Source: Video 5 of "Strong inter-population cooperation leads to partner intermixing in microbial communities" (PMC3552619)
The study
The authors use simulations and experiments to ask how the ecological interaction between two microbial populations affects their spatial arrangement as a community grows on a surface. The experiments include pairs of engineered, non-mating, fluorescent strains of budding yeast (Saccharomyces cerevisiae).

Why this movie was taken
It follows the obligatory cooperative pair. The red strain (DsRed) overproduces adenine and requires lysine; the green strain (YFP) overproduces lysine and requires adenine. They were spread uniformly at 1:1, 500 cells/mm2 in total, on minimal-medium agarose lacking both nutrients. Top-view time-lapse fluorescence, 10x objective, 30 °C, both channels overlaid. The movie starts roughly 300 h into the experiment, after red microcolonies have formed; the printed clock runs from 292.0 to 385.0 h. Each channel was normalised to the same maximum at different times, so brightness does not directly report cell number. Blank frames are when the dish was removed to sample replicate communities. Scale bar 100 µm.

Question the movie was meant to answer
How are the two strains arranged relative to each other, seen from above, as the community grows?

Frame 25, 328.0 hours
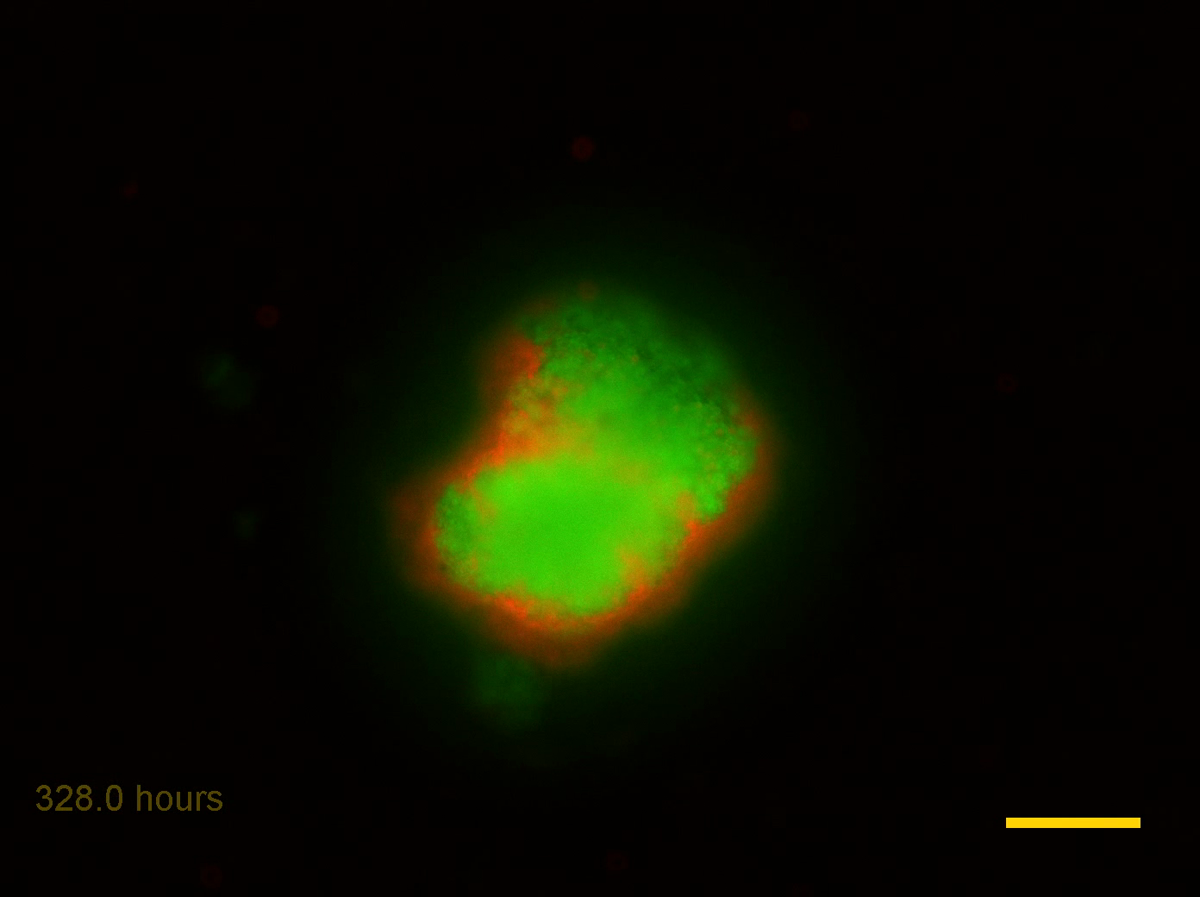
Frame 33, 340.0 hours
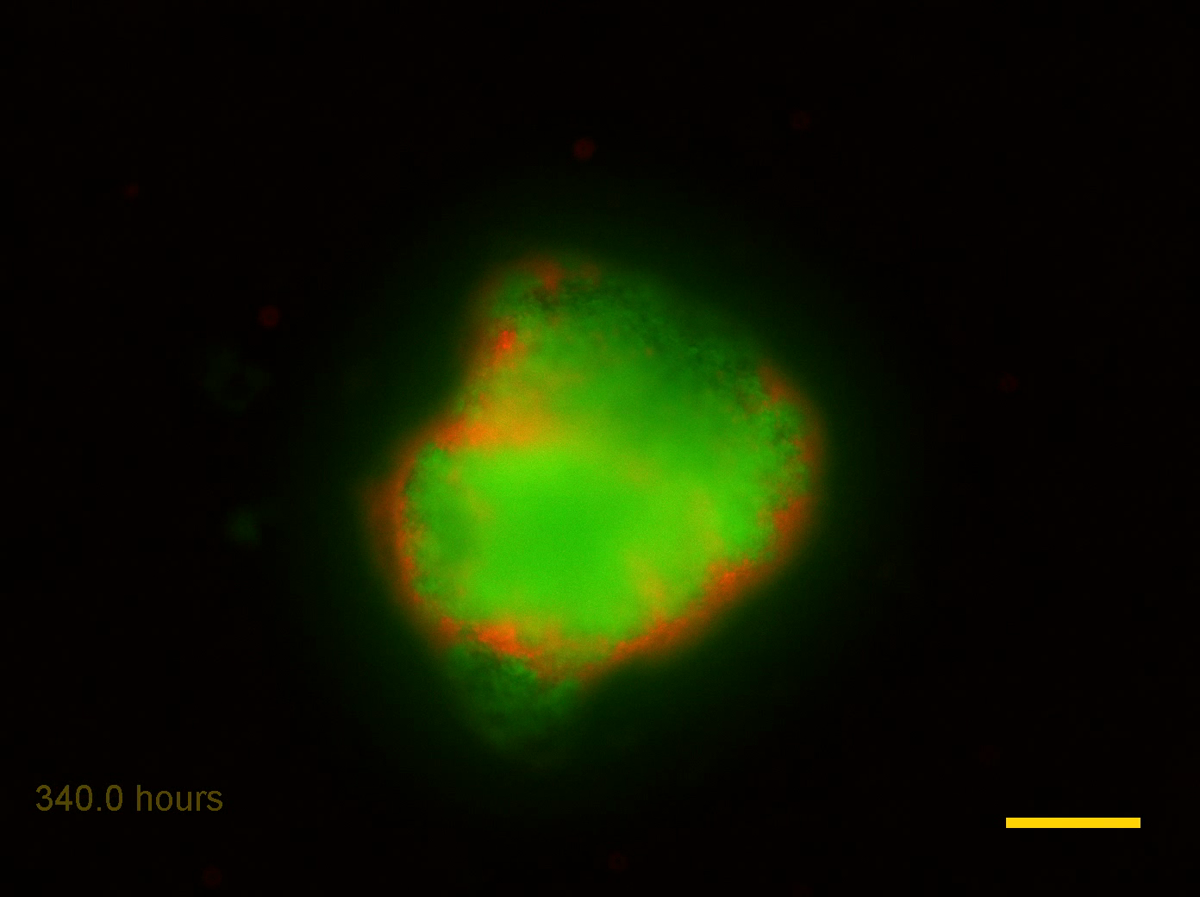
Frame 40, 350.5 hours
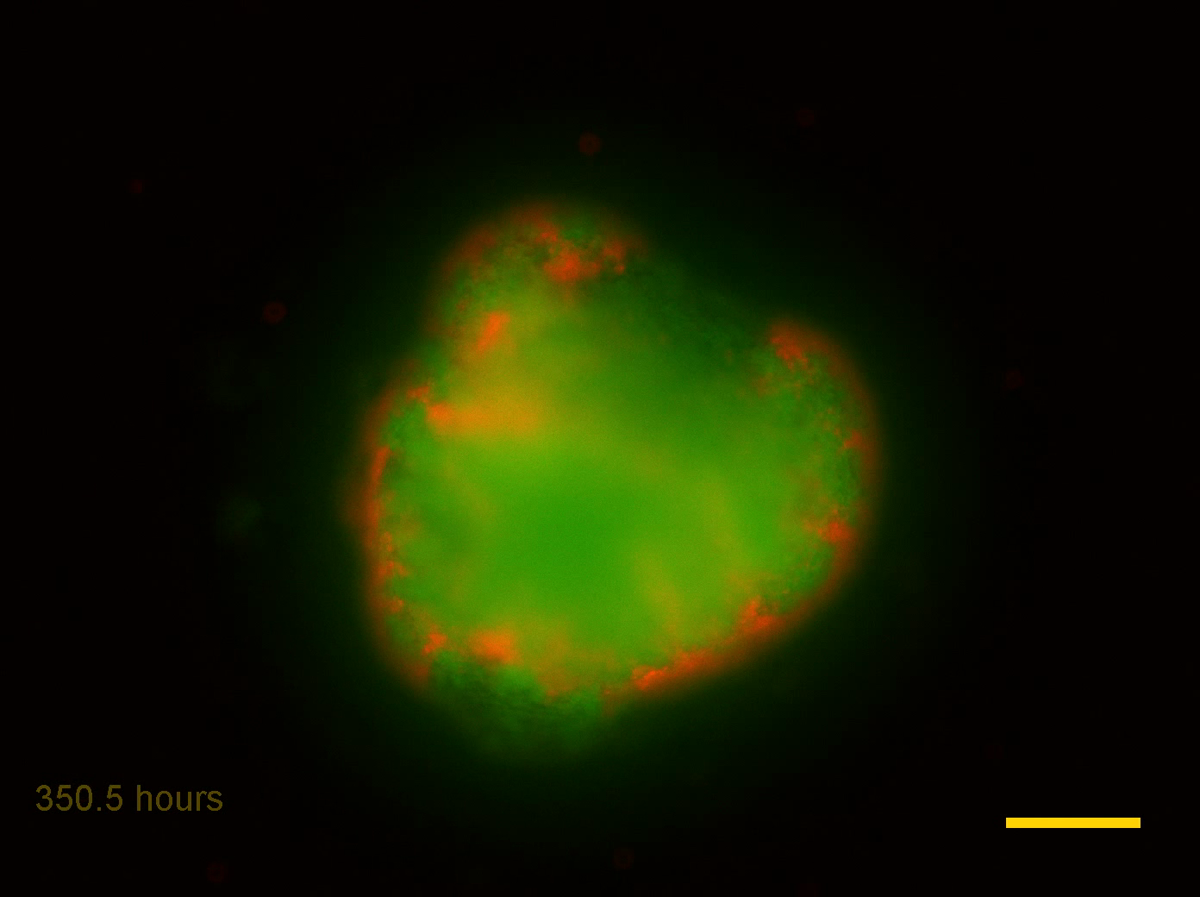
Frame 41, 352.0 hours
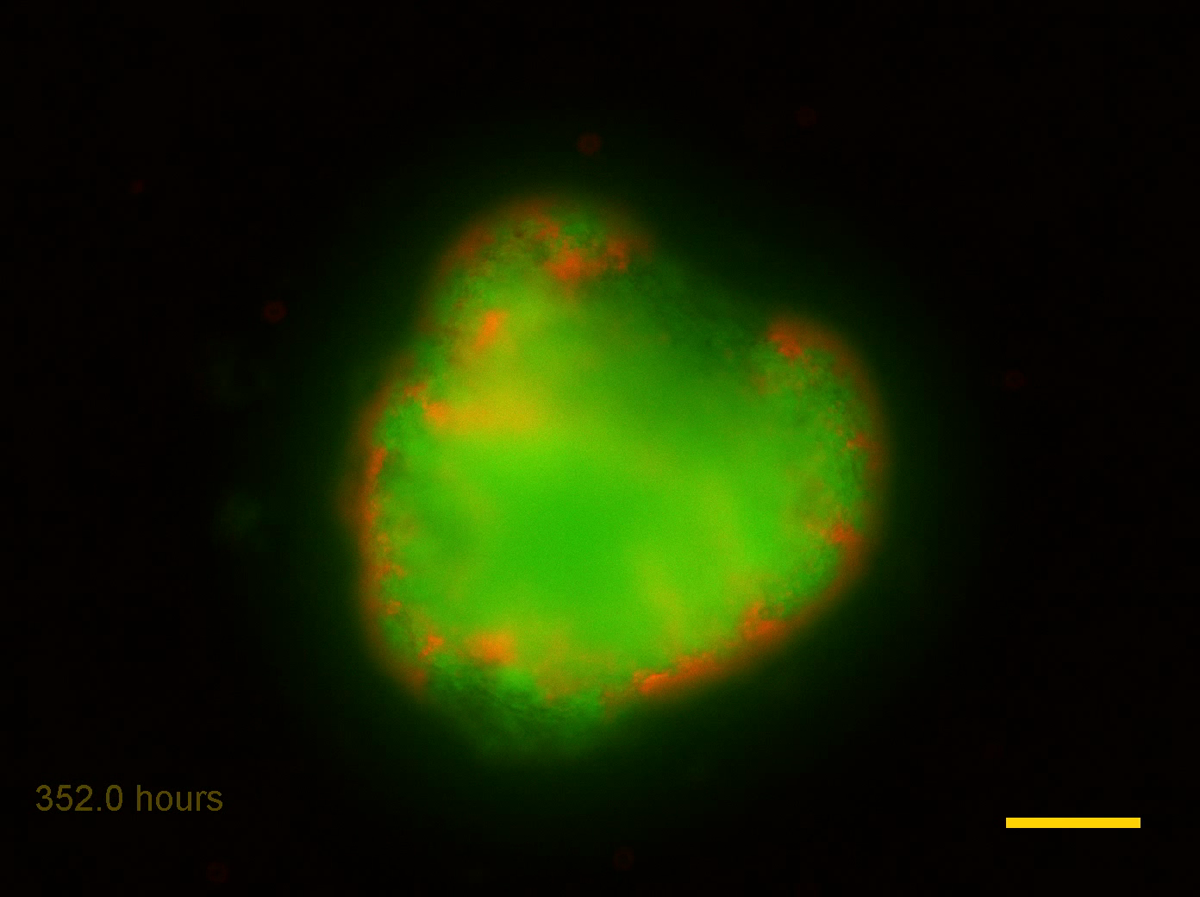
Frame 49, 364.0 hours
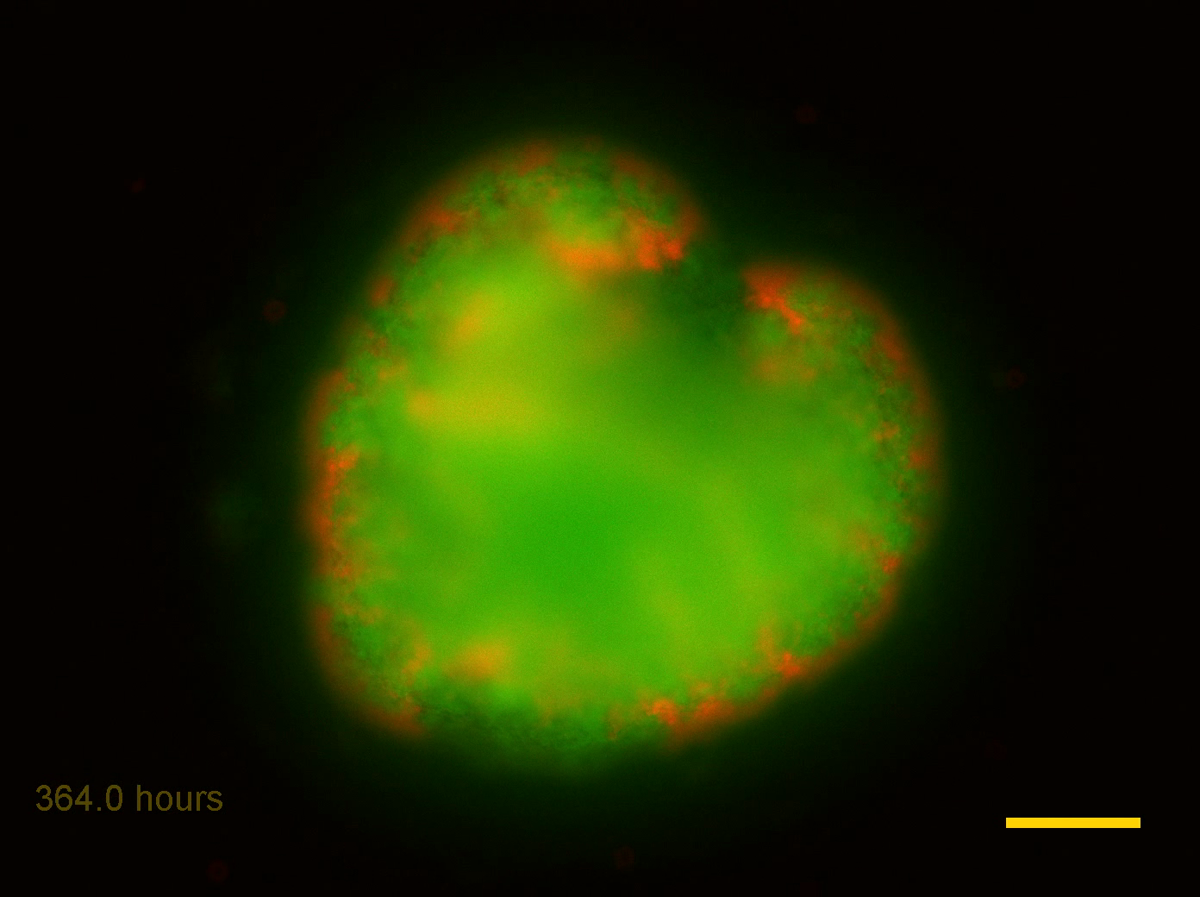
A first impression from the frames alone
A nearly continuous DsRed border breaks into small clusters alternating with YFP cells. Frames: at 328 h DsRed forms a border around much of a coherent YFP cap. By 340 to 350.5 h it is broken into clusters, and by 364 h and later the clusters are small, tooth-like and repeated around the rim, with YFP cells between them. Ordinary expanding yeast fronts usually coarsen into broader sectors by drift, so mixing that becomes finer with time is the opposite trend. Inference: YFP cells break through the border wherever they have a DsRed neighbour. The cluster size could reflect the distance over which lysine and adenine are exchanged, a possible front instability with a preferred spacing.

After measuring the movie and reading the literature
Yeast partners stay mixed at growing edge
In one colony of two mutually dependent yeast strains, a red border gives way to small red and green clusters that multiply along the growing edge without a steady further shrinking, much as already published for obligate partners.

Some tests that would decide this could not be run. There is one cooperative community, no nutrient-supplemented control of this pair, no section through this rim, and the edge is out of focus for the whole claimed window.

The change is seen in both flanks examined. On the right, just inside the edge, red peaks rise from about one along 178 um at 328 h to about ten along 407 um at 371.5 h; the left rises from 1.26 to 1.82 per 100 um by frame 45. Red and green anticorrelate along the rim. No red pixels saturate.

Steady refinement is not confirmed, and the evidence is mixed. Deeper on the right flank the texture is as fine at 328 h as at 371.5 h, and near the edge it was already fine at frame 19. The detrended red/green length is 10-12.5 um in 15 of 15 frames, while Videos 2 and 4 coarsen. But the deeper left flank does become finer, from 16.3 um to 8.7 um between frames 29 and 37, and then holds through frame 45, after which the printout was cut off. Frame 37 is also when lone cells are somewhat sharper. So constant scale holds in one of two flanks; the other refines once.

A preferred spacing is not supported. One flank has significant spectral peaks in frames 33-41, but over frames 35-41 the wavelength stretches in step with the arc, as the same four clumps would, and is lost by frame 43.

The border has a plain origin: it is the part of the founding red microcolony not yet overgrown (a check overlay), in line with the paper's partial covering of red by green. Blur affects the outermost skirt, which resolves into teeth only after the second gap. It does not readily explain the inner clusters, whose share of fine detail is constant while artificial blur halves it. Whether red was unbroken at the agar edge cannot be told.

My explanation, at about 65%, is ordinary intermixing under obligate exchange, which opposes drift. That cause is inferred. The paper's interaction length of 30-50 um exceeds its 10-20 um patches, so cluster size does not measure exchange distance.

The source paper reports the fixed vertical patch size and edge intermixing and shows this community in Figure 2C, but no rim time course. Constant patch width in obligate cross-feeders, against widening in competitors, is published, and branching that multiplies boundaries is modelled. What is left is one time course of a known kind. In-focus raw channels with and without both nutrients would decide it.

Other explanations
1. Focus: a blurred red skirt looks continuous and later sharpens. For: agar plane defocused from frame 17; partial sharpening at frame 37; skirt resolves only after the second gap. Against: cell B is equally blurred at frames 25 and 49 (6.5, 6.6 um; cell A at 49 is contaminated by the colony), and the fine-detail share of the rim is constant (0.33-0.36, frames 19-58) whereas artificial blur lowers it to 0.18. About 15% as the full explanation, about 50% as a contributor.
2. Overgrowth only: YFP covers an intact red layer seen through gaps. For: the paper reports partial covering. Against: sections of other communities show patches at flanks, though panel A has a red base at one edge. Not tested in this community. About 15%; overlaps with the best explanation.
3. Front instability with a preferred wavelength. For: significant spectral peaks in frames 33-41 on one flank. Against: that wavelength stretches with the arc and is gone by frame 43. About 5%.
4. Mixing from sideways budding. For: the paper says it adds mixing. Against: neutral controls coarsen, but they lack a free rim. About 10%.
5. Per-frame brightness scaling cannot create alternation along the rim. <2%.

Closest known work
Nearest: PMC5584972 (opened). Obligate cross-feeding bacteria expanding on agar keep approximately constant single-strain patch width; with supplements (competition) patches widen. Same behaviour; differs in organism and in starting mixed rather than from a one-strain edge. It states qualitative agreement with yeast studies. Left as new here: only the time course of a one-strain border turning into an alternating rim in one yeast community.
PMC7674409 (opened): in a strong-mutualism model interspecies boundaries rise by branch bifurcation; weak mutualism gives producer-led sequential expansion. Bacteria and nitrite, same logic.
PMC3552619 (source, opened): same community, vertical patch size and edge intermixing.
PMC3823188 (opened): same strains plus a cheater; cooperators mix in pods and associate more at expanding fronts.
PMC9581386 (opened, only references returned; abstract): sectors, spirals, engulfment in a mutualism model.
PMC13137332 (abstract only). PMC5728587 (abstract only): neutral fronts lose domain walls.

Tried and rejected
Whole-rim correlation width as proof of refinement: dominated early by red-free notch and bottom sectors. Periodicity: significant on one flank in frames 33-41 but stretching with the arc, so not a fixed spacing. Defocus as the full cause: not supported for inner clusters (blur control), kept for the outer skirt. Counting split and merge events: the angle-time kymograph suggests streaks appearing and branching, but contour jumps near the notch prevent a count. One search for the yeast mutualism-versus-drift expansion paper did not return it, so it is not used.

